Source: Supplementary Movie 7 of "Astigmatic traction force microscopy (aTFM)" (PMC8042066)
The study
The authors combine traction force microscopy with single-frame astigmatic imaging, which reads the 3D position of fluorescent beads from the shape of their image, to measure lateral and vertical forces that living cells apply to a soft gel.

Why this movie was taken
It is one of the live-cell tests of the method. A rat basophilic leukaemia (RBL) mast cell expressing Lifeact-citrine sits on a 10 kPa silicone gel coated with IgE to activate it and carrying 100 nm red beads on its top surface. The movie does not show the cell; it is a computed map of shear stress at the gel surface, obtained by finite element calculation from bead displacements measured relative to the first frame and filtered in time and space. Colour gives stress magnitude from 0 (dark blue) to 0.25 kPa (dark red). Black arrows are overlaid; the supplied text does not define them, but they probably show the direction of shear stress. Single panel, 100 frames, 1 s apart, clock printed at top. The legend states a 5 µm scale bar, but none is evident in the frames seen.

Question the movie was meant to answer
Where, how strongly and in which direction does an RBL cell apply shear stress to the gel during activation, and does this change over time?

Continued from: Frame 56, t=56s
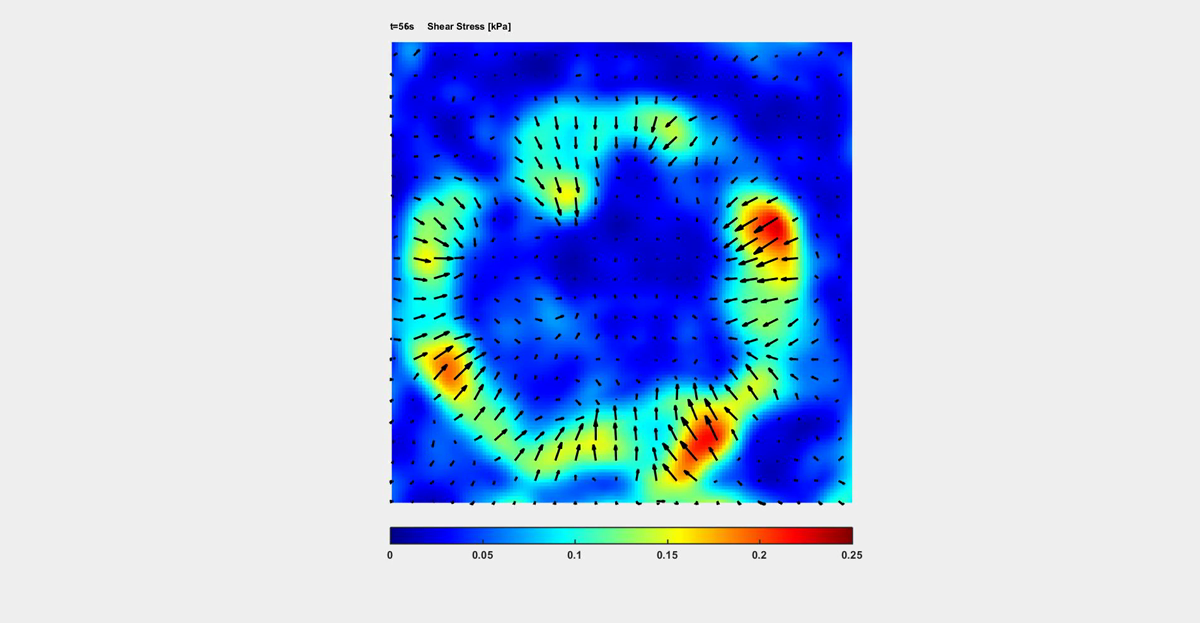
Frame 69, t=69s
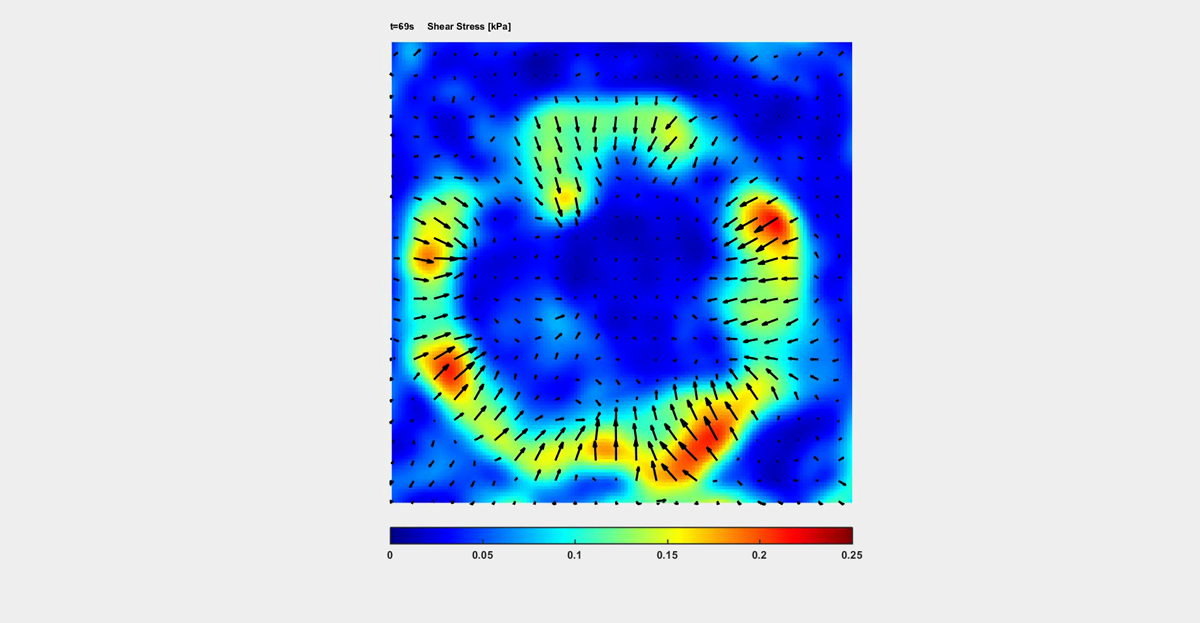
The RBL cell is evening out the pull around its rim: its strongest contacts hold near a similar level while weaker ones gain. The right-hand peak eases slightly to about 0.215 kPa, and the lower-left site rises to about 0.21 kPa, mostly by 63-65 s. The lower-right peak stays near 0.21 kPa as its load extends along the outer band. Similar plateaus at separated contacts suggest a shared limit, perhaps where the drag of flowing actin balances gel resistance and bond slippage; the right plateau need not be purely local.

The left rim climbs to about 0.18 kPa without a stronger direct pull from the right. The lower-right band, pulling up and leftward, probably supplies part of the balance, so the whole actin network matters more than opposite pairs.

The second lower site reaches about 0.18 kPa and its neighbouring gap fills further, supporting the engagement of new contacts. The top arc rises to about 0.14 kPa, but the upper-left gap and quiet middle persist. Total shear around the rim still grows by roughly 8% in this interval, more slowly than before.

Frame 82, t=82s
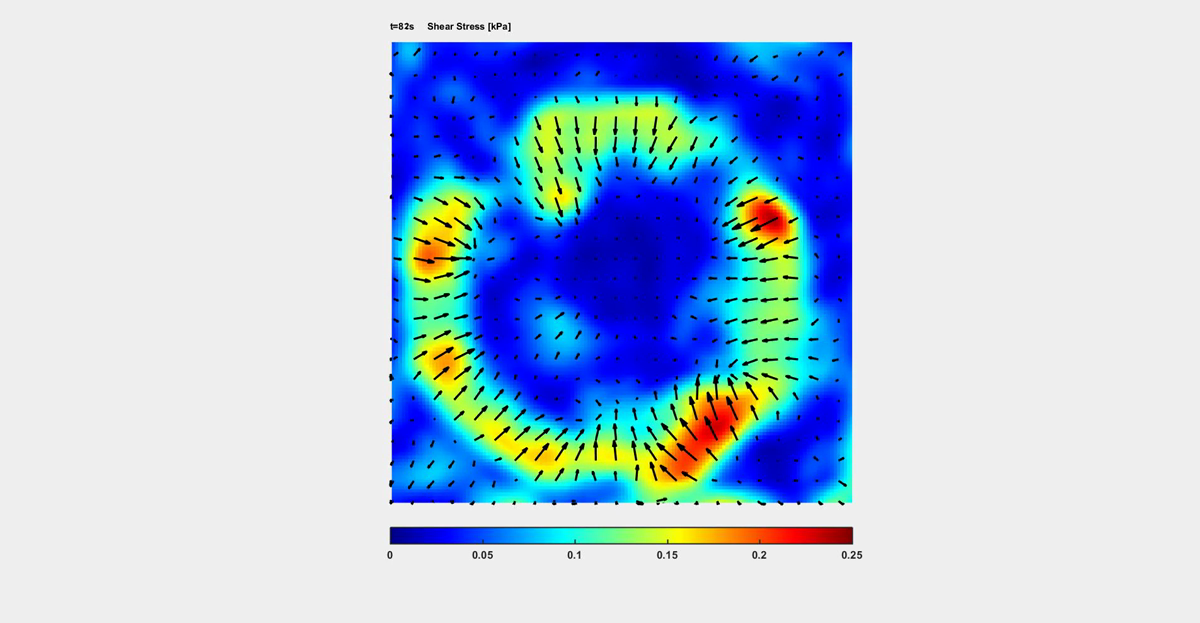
The RBL cell is redistributing load around an established ring of inward pull. The lower-left contact relaxes gradually from about 0.21 to 0.18 kPa, starting near 70 s, without moving inward, while the left rim holds or gains slightly. Contacts there are probably losing actin linkages or slipping, as a general slowing of actin flow should weaken the other sectors too. Instead, the lower-right band strengthens to about 0.23 kPa along its inner end, and the right-hand peak climbs back to about 0.23 kPa, mostly after 79 s.

This divergence weakens my shared-limit idea: the similar plateaus were probably temporary balances between linkage turnover and pull. The arc just below the right peak eases slightly, so load may be refocusing there, although shear summed over the rim still rises by about 6%.

The second lower site falls to about 0.16 kPa as the rim toward the lower left rises to about 0.165 kPa, consistent with load passing between neighbouring contacts. The top arc becomes more even, and the middle stays quiet.

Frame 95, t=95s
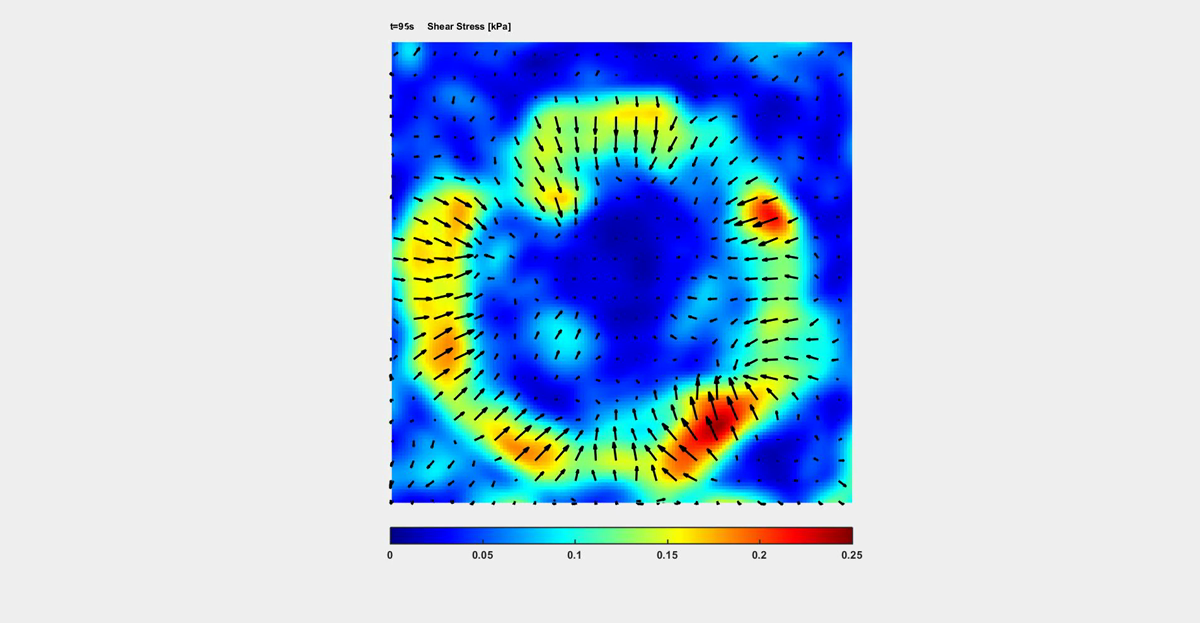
The RBL cell keeps its ring of inward pull but shifts the lead between contacts, while total shear grows only slowly, by about 5%. The right-hand peak eases from about 0.235 to 0.215 kPa after 85 s, and the lower-right contact, still gaining to about 0.24 kPa, becomes clearly the strongest. On the left rim, the single peak near 0.19 kPa softens to about 0.17 kPa while the stretch above it and the weaker one below it gain, leaving one nearly continuous inward-pulling band. Clustered linkages there are probably slipping as neighbours engage the same actin network. At the lower rim load gathers toward the lower left at about 0.18 kPa, and the former second lower site falls to about 0.145 kPa, so its earlier strengthening was only temporary.

Below the right peak, inward shear extends farther outward, and the companion actin film, apparently of the same cell, shows the edge creeping out there, so new peripheral contacts are likely. The top arc reaches about 0.16 kPa on its outer side and the upper-left gap narrows again. The inner patch and a patch behind the right arc strengthen slightly, suggesting weak coupling behind the rim.

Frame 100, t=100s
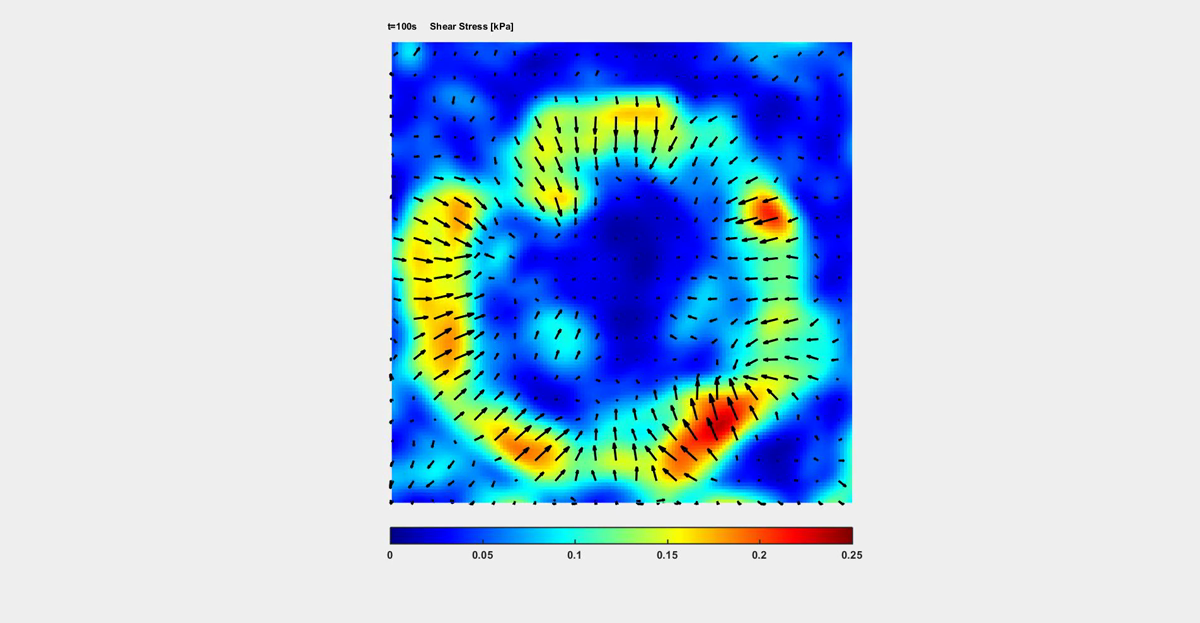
The RBL cell holds its ring of inward pull nearly steady in these last seconds. The lower-right contact eases slightly but stays strongest at about 0.235 kPa, the right-hand one is near 0.21 kPa, and the left, top and lower arcs still pull inward around a quiet middle. The small differences are too slight to call load transfer, and the time filter may also flatten the end of the record. Holding this pattern for five seconds does not require static machinery: actin flow, gel resistance and bond turnover are probably near balance at each contact.

Over the whole movie, the cell added inward shear at its contact rim, reaching about 85% of the final total by 60 s and then gaining slowly while redistributing load between neighbouring sites. In the companion actin film, apparently of the same cell, the edge moved outward over the same period, so this pull accompanied spreading, not shrinkage of the contact. IgE-triggered signalling plausibly drives this, as other RBL cells did not spread without activating antigen (PMC6405992), but this movie has no unactivated control. Nor can it show which receptors or integrins carry the load, or how much myosin II contributes.

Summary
An RBL mast cell pulls on its gel when flowing cortical actin couples to surface-anchored contacts. Because traction is measured relative to the first frame, the movie shows only added shear, not total force. At 1 s it is almost nil. By 6-8 s separate sites load around a weakly stressed middle, the strongest reaching about 0.075 kPa. They join into longer arcs by about 15 s, and by 30 s most of the contact rim pulls inward, with a right-hand peak near 0.18 kPa. That peak reaches about 0.245 kPa at 50 s, then drops to about 0.225 kPa, while other sectors catch up until roughly 69 s. Afterwards the cell gains total shear only slowly and redistributes load: the lower-left contact relaxes from about 70 s, the left rim evens into a band, and after 85 s the lower-right contact, at about 0.24 kPa, overtakes the right-hand one. In the companion actin film, apparently of the same cell, the ring of shear follows the cell edge, which moves outward throughout. The inward pull is therefore best read as retrograde drag behind a spreading edge, not contraction of the whole contact; unequal local changes suggest linkage turnover.

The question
Largely answered for added shear. The cell applies it mainly in a broken ring at its rim, with local peaks of about 0.2-0.245 kPa, pointing inward, while the middle stays low. It changes clearly with time: nearly absent at 1 s, patchy at 8 s, an inward-pulling ring at 30 s, strong in several sectors at 69 s, and similar in overall form but locally rearranged at 100 s. The 30, 69 and 100 s frames show direction best, assuming the arrows mark shear. The movie cannot give pre-existing tension or assign the pull to activation: it has no activation marker or unactivated control. The authors' HeLa cell, with no activation described, also gains shear from near zero over 100 s, so a rise alone is not specific to IgE. Other RBL cells did not spread without activating antigen (PMC6405992), which supports a link.

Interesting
1. Neighbouring contacts trade load while the ring persists, as at the lower rim between 69 and 100 s. Bond slippage and re-engagement could explain it; T cells on gels show load-and-fail cycles at the lamellipodium that need actin dynamics but not myosin II contractility (PMC6426652). I am moderately sure of the redistribution, less of the cause, since filtering blends sites. Image vinculin or talin with traction, using independent bead sets.

2. Force build-up slows after about a minute: 85% of the final shear is present by 60 s. Spreading may be ending, or flow and linkage turnover may have reached balance. I am fairly sure of the slowdown in this cell, unsure of its cause. In other RBL cells myosin II was scarce at the contact during spreading, yet Rho-kinase inhibition blocked contact formation (PMC6405992), so its role is open. Record calcium and edge position alongside traction, compare surfaces without IgE, and inhibit Syk, Arp2/3 or myosin II after contact.

3. The upper-left rim sector stays weaker and coincides with a notch in the cell outline that fills late, while the bottom gap fills at about 53-56 s, when the edge there advances again. Shear may therefore need local edge protrusion to form new contacts. I have moderate confidence for both sectors, low for the weak inner patches. Track local edge speed and integrins with traction, and use a cell-free region to measure noise.

